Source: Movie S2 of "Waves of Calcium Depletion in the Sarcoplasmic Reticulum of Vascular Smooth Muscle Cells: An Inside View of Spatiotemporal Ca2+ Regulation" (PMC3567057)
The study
The authors use a calcium indicator placed inside the sarcoplasmic reticulum (SR), the internal calcium store, of cultured rat aortic smooth muscle cells, to follow stored calcium directly when the cells are stimulated with the vasoconstrictor endothelin-1 (ET-1).

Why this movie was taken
It shows a cell given ET-1 in nominally calcium-free bath solution (no chelator), to separate SR calcium from calcium entry. The cell expresses D1SR, a calsequestrin-targeted CFP/YFP FRET indicator whose FRET signal rises with SR luminal calcium. Single panel, pseudo-coloured by intensity; no colour key is visible, but dark/blue is presumably low and green to red high. The matching figure shows the FRET channel; that the movie does too is likely but not stated. 63x objective, one image per 10 s. In the matching figure, bath calcium is removed at 300 s and 100 nM ET-1 added at 600 s; whether the movie covers all of this is unsure. No clock, scale bar or labels are visible in the two frames seen.

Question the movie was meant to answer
Does the SR calcium signal change during ET-1 treatment without external calcium, and if so, where and how over time?

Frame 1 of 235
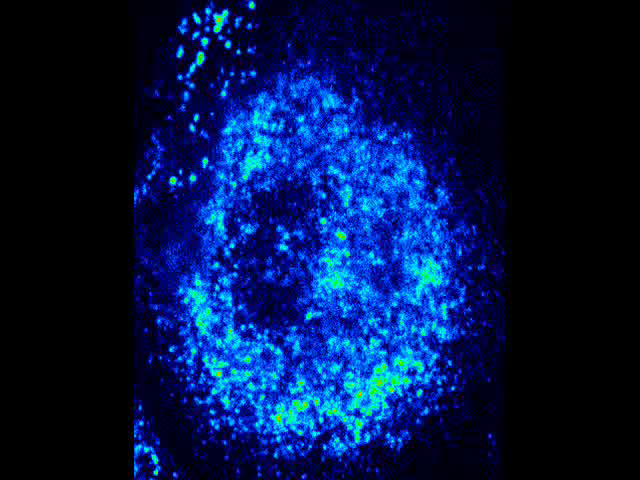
This cultured aortic smooth muscle cell keeps its releasable calcium in the SR, where SERCA pumps load it and calsequestrin buffers it. Endothelin-1 normally acts through Gq-coupled receptors and phospholipase C to make IP3, which opens IP3 receptors on the SR; ryanodine receptors may add to the release. The freed calcium drives contraction, then is pumped back into the SR or extruded across the plasma membrane, and calcium entry replaces what is lost. With almost no calcium outside, that replacement should be minimal, so the experiment asks how far the store empties and whether it can recover from recycled calcium alone.

The cell probably starts unstimulated, with calcium in its store, though one frame cannot show whether bath calcium has already been removed. D1SR marks a dense, granular SR that surrounds a dim region, probably the nucleus, with a few puncta over it, and thins toward the cell edge. The strongest patches lie in the cytoplasm to one side of the nucleus, and neighbouring cells contain scattered bright puncta. These hot spots could be calcium-rich SR or simply places with more SR or more calsequestrin-targeted indicator, since a single intensity image cannot separate them. Change from this baseline will be more informative.

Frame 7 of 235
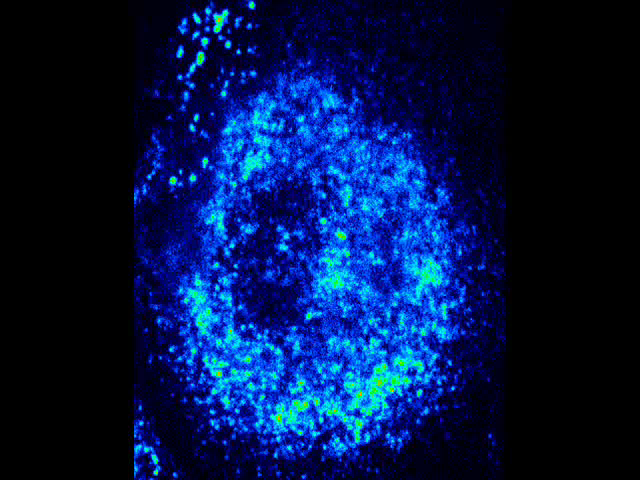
The SR shows its starting calcium store unchanged, but these frames hold almost no biological time. Even the fine grain repeats from frame to frame, so they probably show one microscope image held still. D1SR signal therefore keeps the same level around the nucleus, in the cytoplasmic patches and out to the cell edge simply because it is the same moment. In resting smooth muscle generally, SERCA uptake balances a slow leak from the SR, and that is probably the state here, but this interval cannot test it.

Nor can it show whether bath calcium is already gone or ET-1 already present. The useful comparison will come when a new image arrives, about 10 s later if the stated rate applies.

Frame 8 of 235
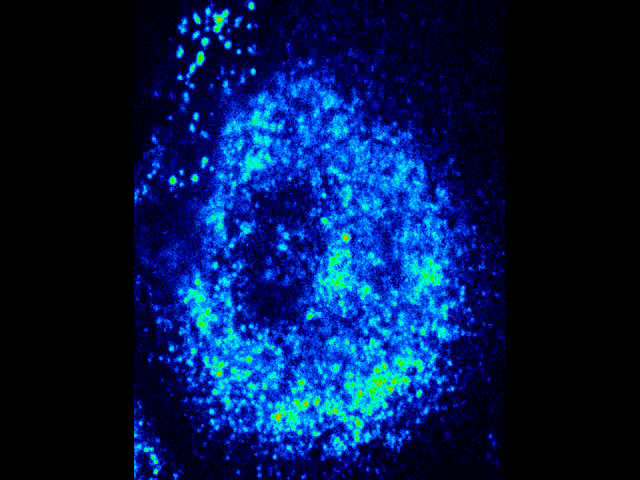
The SR keeps its calcium signal through most of the cell, but the thin SR over the nucleus and along its margin facing the broad side of the cell starts to fade. This is the first new image, about 10 s on. Relative to the SR far from the nucleus, D1SR signal at that margin drops by about a fifth, while the dense patches stay level. A small overall brightening is shared by the neighbouring cells and the background, so it is an imaging change rather than calcium uptake.

Local release outpacing SERCA uptake around the nucleus would lower the signal this way. So would a slight change in focus or in the height of the nucleus, because only a thin layer of SR lies over it. One step cannot separate these, and the cell's outline shows no contraction.

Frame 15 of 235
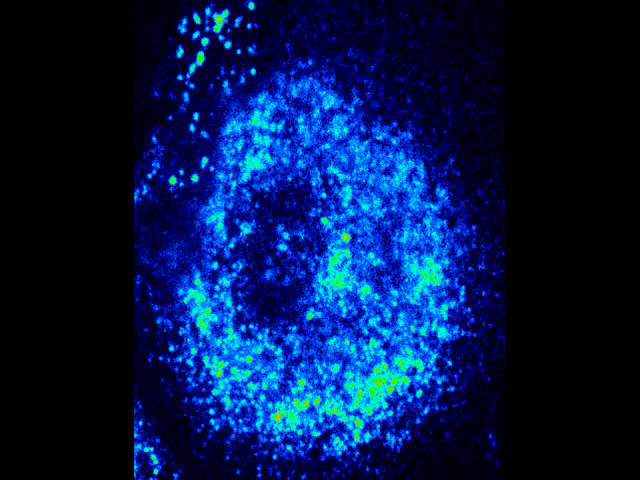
The SR shows nothing new here, because these frames probably repeat the image that arrived at frame 8. D1SR signal keeps exactly the same level around the nucleus, in the dense cytoplasmic patches and in the thin cell edge, with the same fine grain throughout. The fading at the nuclear margin therefore neither deepens nor recovers, but only because no time has effectively passed.

To this point the cell has probably been sampled just twice, about 10 s apart. SERCA uptake may well match leak in the bulk of the SR, but two images cannot show it, and they do not place the cell before or after calcium removal or ET-1.

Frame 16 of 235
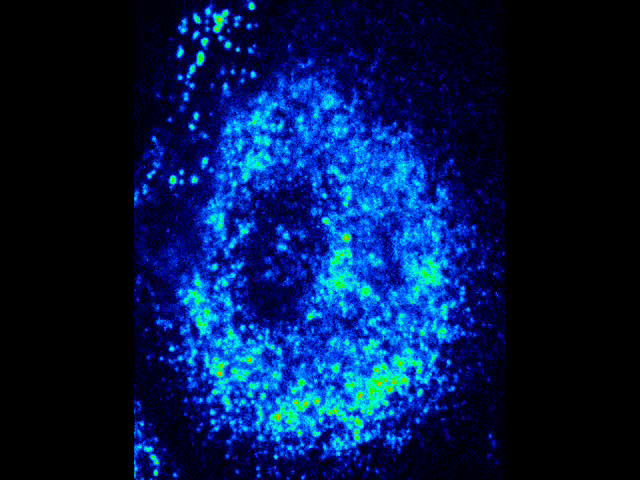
The SR over the nucleus and along its margin fades further in this new image, about 10 s after the last, while the rest of the SR holds its calcium signal. At the margin facing the broad side of the cell, D1SR signal falls by roughly another seventh relative to distant SR. The fall is in the same place and direction as at frame 8, so it is becoming a local trend rather than flicker. The dark nuclear profile widens as a result, and the dense patches toward the cell edge keep their strength.

A slow release from perinuclear SR, not matched by SERCA, could do this. The nucleus rising or swelling into the imaged plane, or a slow focus drift, could also do it without any calcium loss. The restriction to the nucleus argues against a cell-wide ET-1 release so far.

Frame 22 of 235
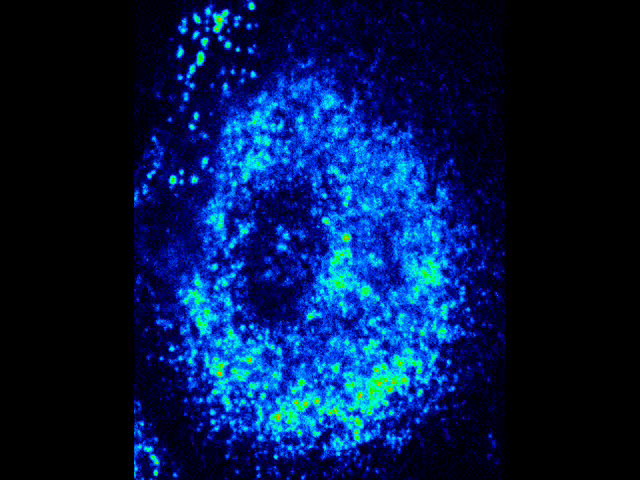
The SR shows no further change, because these frames probably repeat the image that arrived at frame 16. D1SR signal over the nucleus, at its faded margin and in the dense cytoplasmic patches stays exactly level, with the same fine grain. The pause in the perinuclear fading is therefore not evidence that uptake has caught up with leak.

Three distinct images, spanning about 20 s, have probably been seen. The cell keeps its outline, and whether external calcium is still available to top up the store remains unknown.

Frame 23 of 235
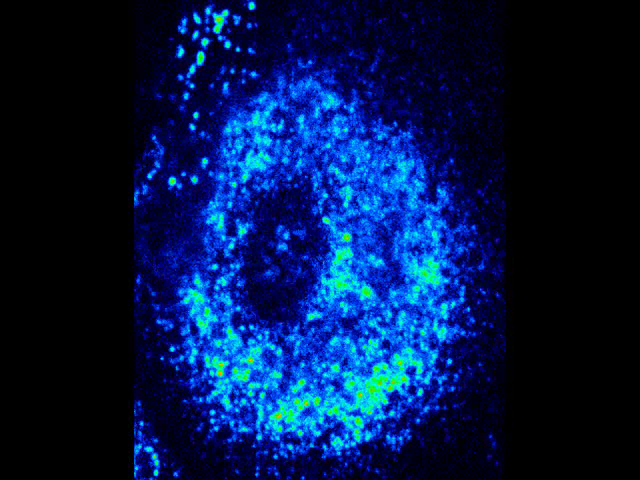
The SR is now changing in two places at once, about 30 s into the recording. Around the nucleus, D1SR signal falls again: the margin facing the broad side of the cell has lost about 40% of its strength relative to distant SR over three successive images. In a separate patch of cytoplasm between the nucleus and the nearby cell edge, a few puncta strengthen slightly. Most other SR keeps its level, and neighbouring cells show only a slight dimming shared with the whole field.

Calcium released around the nucleus and taken up elsewhere by SERCA could give opposite changes like these, but a small shift in focus or in the height of the nucleus remains as likely for the fading. The brightening patch is small and could be SR bunching or filling. Each microscope image appears to be held for six to eight frames, so this is probably only the fourth image, and its place in the figure's timeline is unknown.

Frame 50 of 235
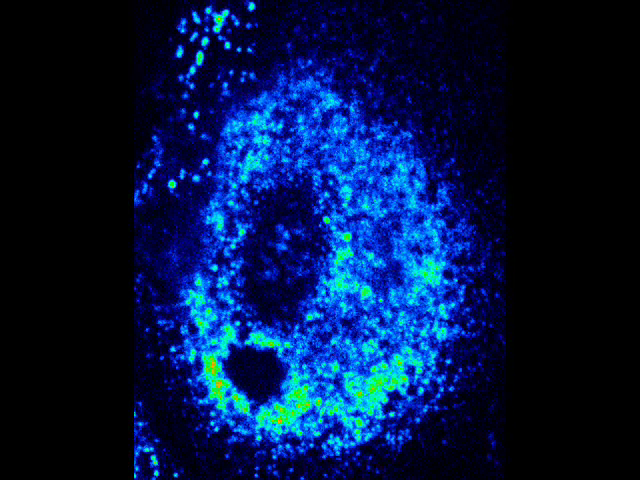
The SR is abruptly remodelled in one region of cytoplasm between the nucleus and the nearby cell edge, while most of the rest keeps its D1SR signal. The cluster of puncta there first strengthens by about a quarter. In the next distinct image, about 10 s later, a sharp-edged gap has opened in the middle of it, and in the image after that the gap has nearly doubled in area. The faded SR at the nuclear margin levels off, so that change came before the gap and is not simply its spread.

The gap is nearly as dark as the background outside the cell, and puncta beside it shift outward into a brighter rim. Total signal in the region hardly falls, which is what SR pushed aside, perhaps by a swelling vacuole, would give. The alternative is a local depletion wave: SR that overfills, releases, and recruits its neighbours as calcium spreads, with some recaptured by SERCA in the rim. One channel cannot exclude that, and nothing marks when ET-1 arrived.

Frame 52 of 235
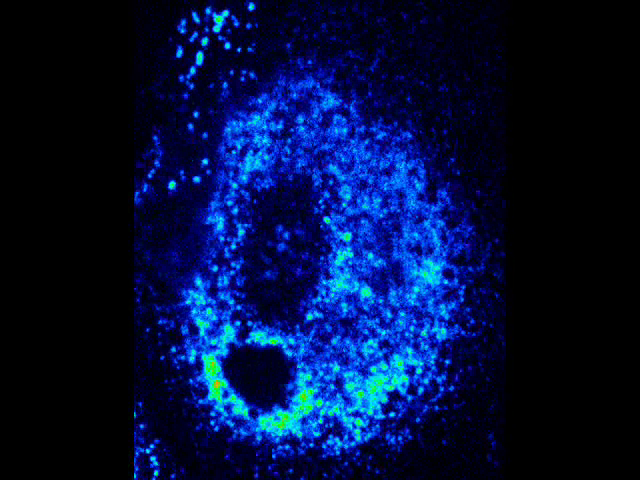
The gap in the SR grows by nearly half in one new image, about 10 s, and becomes rounder. Its margin advances most into the inner cytoplasm, about twice as far as toward the nearby cell edge, and the strip of SR beside the nucleus is nudged slightly toward the nucleus. Puncta at the margin are carried along, so SR is probably being pushed aside by something expanding, such as a vacuole. A front of SR emptying would also enlarge the dark area, but should leave dimming puncta in place. What fills the gap is unknown, because D1SR marks only the SR.

The signal drops by nearly a fifth everywhere, in this cell and its neighbours alike, with the background falling too. That points to a change in imaging or display, not a loss of stored calcium. Allowing for it, the rim is slightly stronger than before relative to distant SR. The cell's outline barely changes, so whole-cell contraction is not evident.

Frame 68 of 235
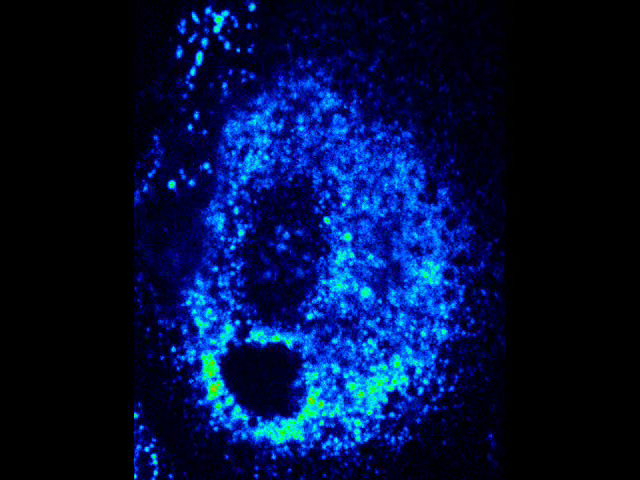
The gap keeps expanding, more slowly than when it opened, and the surrounding SR yields to it. Its area grows by about 40% over two new images about 10 s apart, pushing back the SR on its inner side and now clearly toward the nearest cell edge as well. The strip of SR between it and the nucleus barely moves. Rim puncta are carried outward rather than erased, and small dark pockets separate them, as expected if the SR is being stretched around a swelling vacuole. The pockets could be small vacuoles too, but nothing here identifies their contents.

Elsewhere the SR keeps nearly the same D1SR signal, so no cell-wide loss of stored calcium follows. The rim also keeps its strength relative to distant SR while it lengthens, which is hard to reconcile with a front that simply empties the SR it reaches. Over the nucleus the faded signal has stopped falling and begins to edge back.

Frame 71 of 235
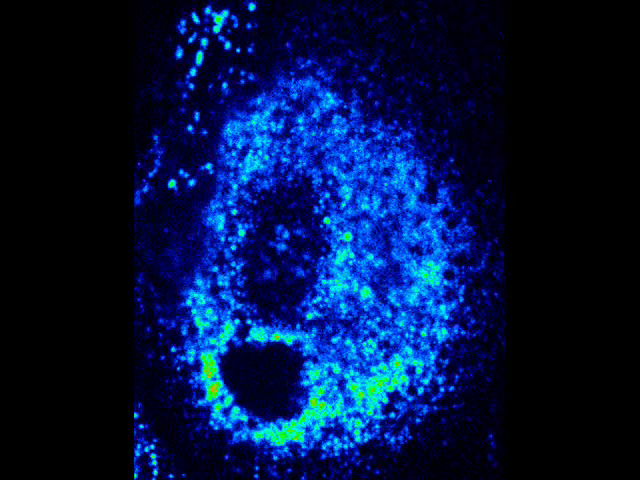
The gap is still growing, by about 7% in area in one new image about 10 s later, and the SR beside it keeps giving way without a visible loss of stored calcium. Its margin moves a little further into the inner cytoplasm and toward the nearest cell edge, with puncta there shifted the same way. The SR strip next to the nucleus stays nearly in place, perhaps because the nucleus resists displacement. The smoother outline still suits a vacuole under pressure, although a fluid-filled split in the cytoplasm could look similar.

D1SR signal looks stronger across the rim and distant SR, but neighbouring cells brighten by the same fraction and the background rises as well. This reverses the earlier drop in the whole field, so neither change reports SR emptying or refilling. The cell's outer outline holds, and this remains local remodelling rather than a recognisable ET-1 response.

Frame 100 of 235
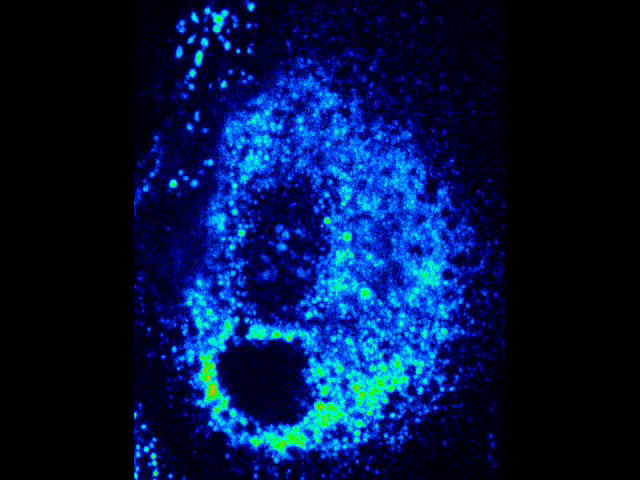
The gap is still expanding, but more slowly, and the SR yields around it while keeping its stored calcium. Over probably four new images, about 40 s, its area grows by nearly a fifth, with very little added in the last one. Such slowing would fit a vacuole whose swelling is increasingly resisted by the surrounding cytoplasm. Puncta in the edge-side rim stay separated by small dark pockets, so the rim is probably being stretched rather than destroyed.

The area now dark originally held about a quarter of this region's D1SR signal, yet the region as a whole has lost only a few percent relative to distant SR. The missing signal is mostly accounted for in the rim, which favours displacement over emptying in place, although calcium moved from emptied SR into its neighbours could partly mimic it. At this pace the whole movie would span under six minutes, too short for the figure's full sequence. Calcium may already be removed, or ET-1 already present.

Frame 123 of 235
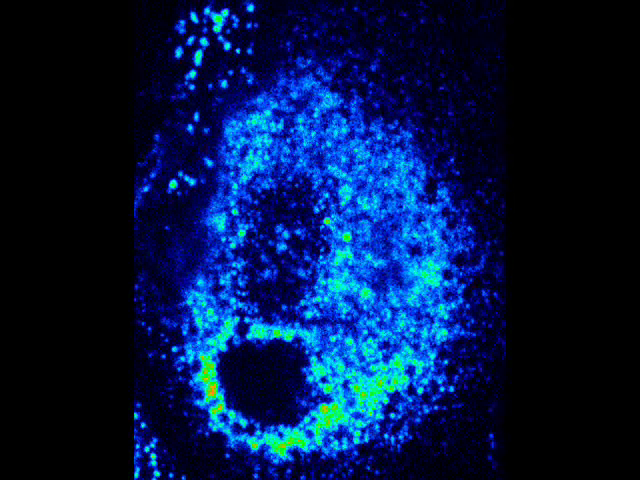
The gap has nearly stopped growing, adding only 2-3% in area over probably three new images, about 30 s. Puncta just outside it still creep outward on the inner side and toward the cell edge, so the SR is settling rather than moving back. If this is a vacuole, its swelling pressure is probably close to balanced by the surrounding cytoplasm. If instead SR is emptying, the front has almost halted. Nothing yet suggests collapse, repair or refilling of the dark region.

The SR over the nucleus, which faded early in the recording, meanwhile regains some D1SR signal: it rises by about a tenth relative to distant SR, and the dark nuclear profile shrinks. Slow refilling by SERCA is one reading; focus or the nucleus settling back is another. The remaining SR keeps its level and neighbouring cells do not diverge from it, which argues against a cell-wide ET-1 release here.

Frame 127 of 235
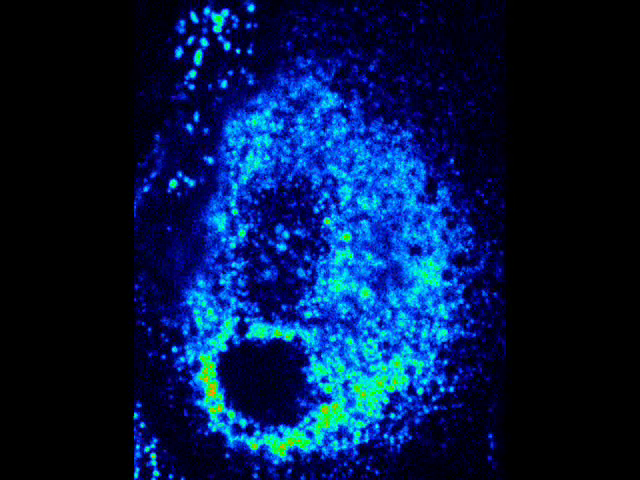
The SR keeps both its calcium and its new arrangement around the gap, with no change larger than flicker. These frames probably add one new image, about 10 s. The gap's margin stays in place next to the nucleus, on the inner side and toward the cell edge, which supports the view that its growth has nearly stopped. If it is a vacuole, swelling and cytoplasmic resistance are probably close to balance.

The edge-side rim looks marginally stronger in a few spots, but so do the rest of the cell and its neighbours, so this is not evidence of refilling. SERCA uptake is probably still offsetting any leak in the SR that retains signal, but so short an interval could not reveal slow depletion, and nothing here shows whether ET-1 is present.

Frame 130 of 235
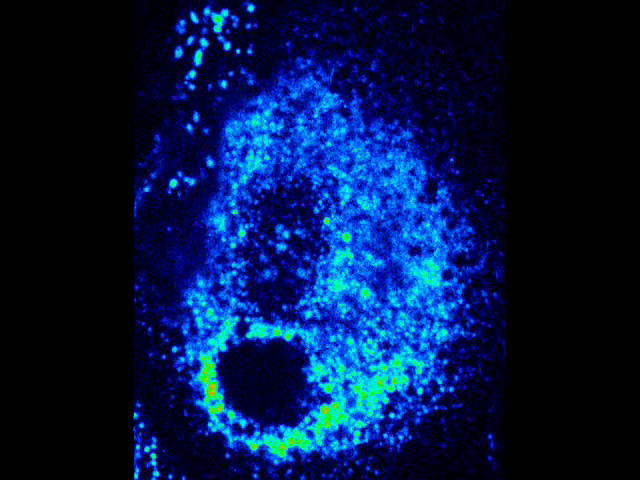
The SR keeps its calcium and its arrangement around the gap in this step. D1SR signal dims slightly with one new image, about 10 s after the last, but it does so by about 5% throughout the cell, and neighbouring cells and the background dim by a similar fraction. That is a change in imaging or display, not a release of stored calcium. Relative to distant SR, neither the rim nor the SR around the nucleus loses signal.

The gap does not close, and its area changes by only 2-3%. A real ET-1 release in this cell should lower its signal while leaving the background alone; the dense SR stays well filled with signal, and the cell's outline gives no sign of contraction.

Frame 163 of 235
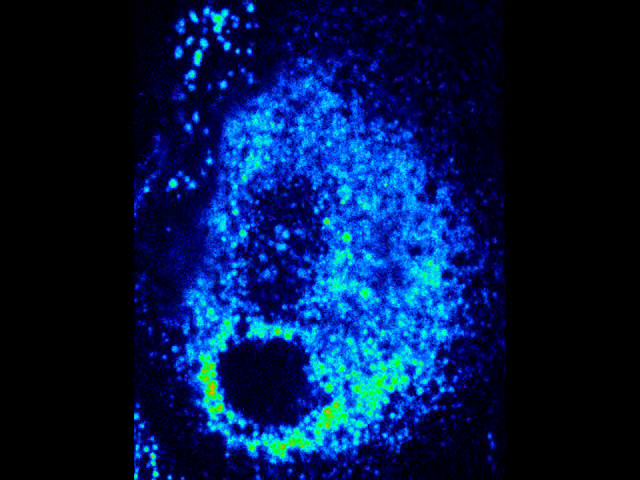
The SR around the gap stays in a steady arrangement and still holds most of its calcium. Over probably four new images, about 40 s, the gap neither clearly grows nor closes. The rim and perinuclear puncta keep their places, so whatever opened the gap seems to have reached a stable end state. D1SR signal in the rim slips by only a few percent relative to distant SR, and the slight dimming at frame 130 does not continue.

No D1SR signal returns inside the gap. That suits SR held aside by a vacuole. Fully emptied SR that cannot refill without external calcium might look equally dark if low signal is cut off in the display, but the puncta that moved outward as the gap opened, and the nearly unchanged total signal of the region, favour displacement. A single channel cannot settle it.

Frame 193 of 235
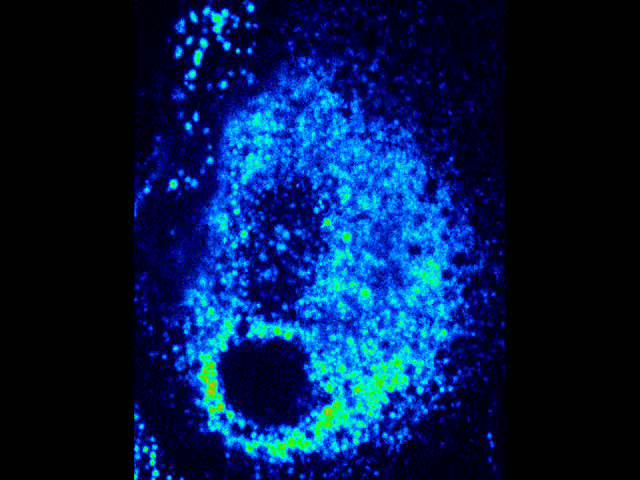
The SR does not refill the gap, and the gap's margin and the puncta beside and over the nucleus stay put through probably five more images, about 50 s. Whatever displaced or emptied this region has stopped acting without being reversed. The rim's advantage is slowly shrinking, however: its D1SR signal has fallen by about 6% relative to distant SR. Crowded SR spreading back out could cause that, as could slow calcium loss or bleaching of the strongest puncta. The rest of the field brightens slightly, including the background, so the comparison is only relative.

The gap has kept a sharp edge for nearly four minutes, which helps weigh the two readings. The ER/SR is described as a network of interconnected tubules and cisternae without diffusion barriers (PMC9275787), so an emptied patch beside calcium-filled SR should blur or partly refill unless it were cut off. That modestly favours displaced SR. The cell's outline is also unchanged, so contraction is not evident.

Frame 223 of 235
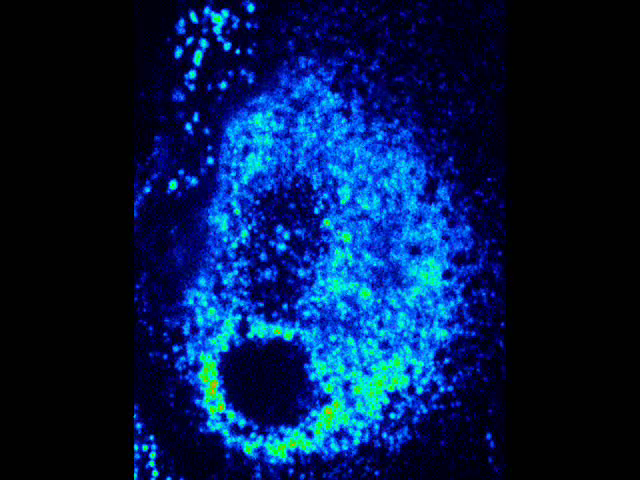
The SR keeps both its calcium and its arrangement around the gap through probably five more images, about 50 s, so the local change is neither spreading nor reversing. The gap's margin and the puncta beside and over the nucleus hold their places. A few puncta in the rim, including one in the strip by the nucleus, look marginally stronger, but the rim as a whole stays level relative to distant SR, so this is not refilling.

The SR over the nucleus has regained its starting D1SR signal, so the early fading there has reversed while the gap has not. Two different processes are therefore likely: a reversible change around the nucleus, from calcium or focus, and a lasting loss of signal where the gap lies, from displaced SR or a local store that cannot refill. SERCA uptake probably still offsets leak in the remaining SR. A link to ET-1 cannot be judged without a visible addition time.

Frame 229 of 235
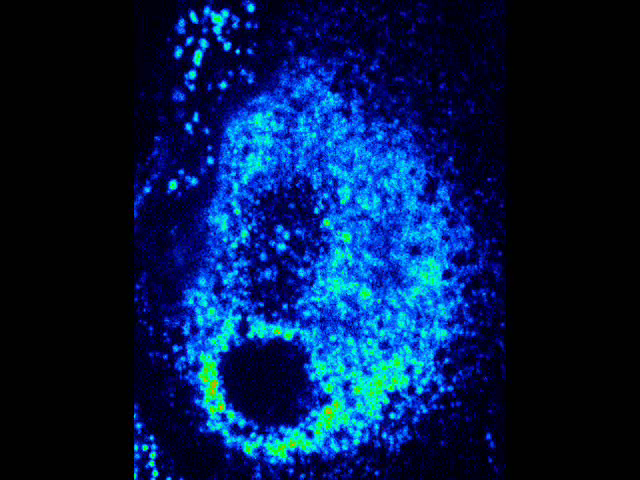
The SR shows no further calcium loss or recovery, and its arrangement around the gap is unchanged. D1SR puncta in the rim, over the nucleus and in neighbouring cells keep their places and strength. These frames probably repeat a single microscope image, so they add almost no new time and cannot test for slow leak or reuptake.

Near the movie's end, the store therefore remains as it was left: signal persists through most of the cell, and one region stays dark after opening abruptly and then widening more slowly. What has been lost there is D1SR signal, which is not proven loss of calcium. SR pushed aside, probably by a vacuole, still explains the displaced puncta best, but a local store emptied by ET-1 and unable to refill without external calcium remains possible.

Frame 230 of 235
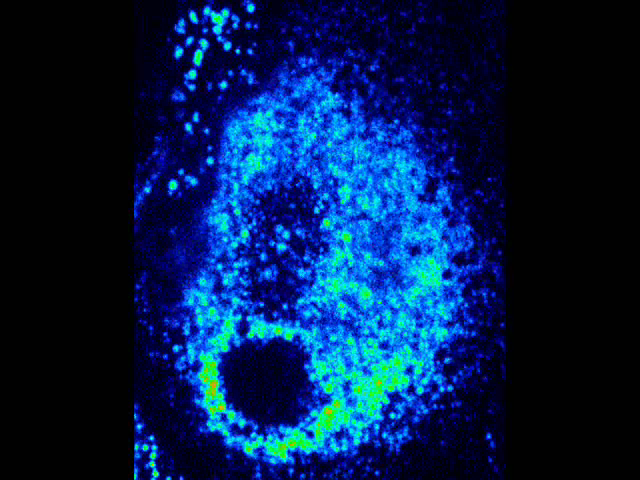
The SR still neither loses more calcium nor refills the dark region. This is probably a new microscope image, about 10 s after the last. D1SR puncta over the nucleus and along the rim stay in place, and the gap's margin does not move. The cell looks about 6% brighter, but neighbouring cells and the background brighten by a similar fraction, so this is not SERCA refilling the store. One of the strongest spots in the strip between gap and nucleus looks weaker while its neighbours hold their level, which is no more than flicker.

Because this is a new image, it tests the steady state slightly better than the repeated ones at frame 229: leak and SERCA uptake are probably still near balance in the SR that retains signal. Without net recovery, any calcium recycled from the cytosol is not visibly restoring the dark region. That would be expected if SR was pushed out of it, but also if an emptied store there cannot reload without external calcium.

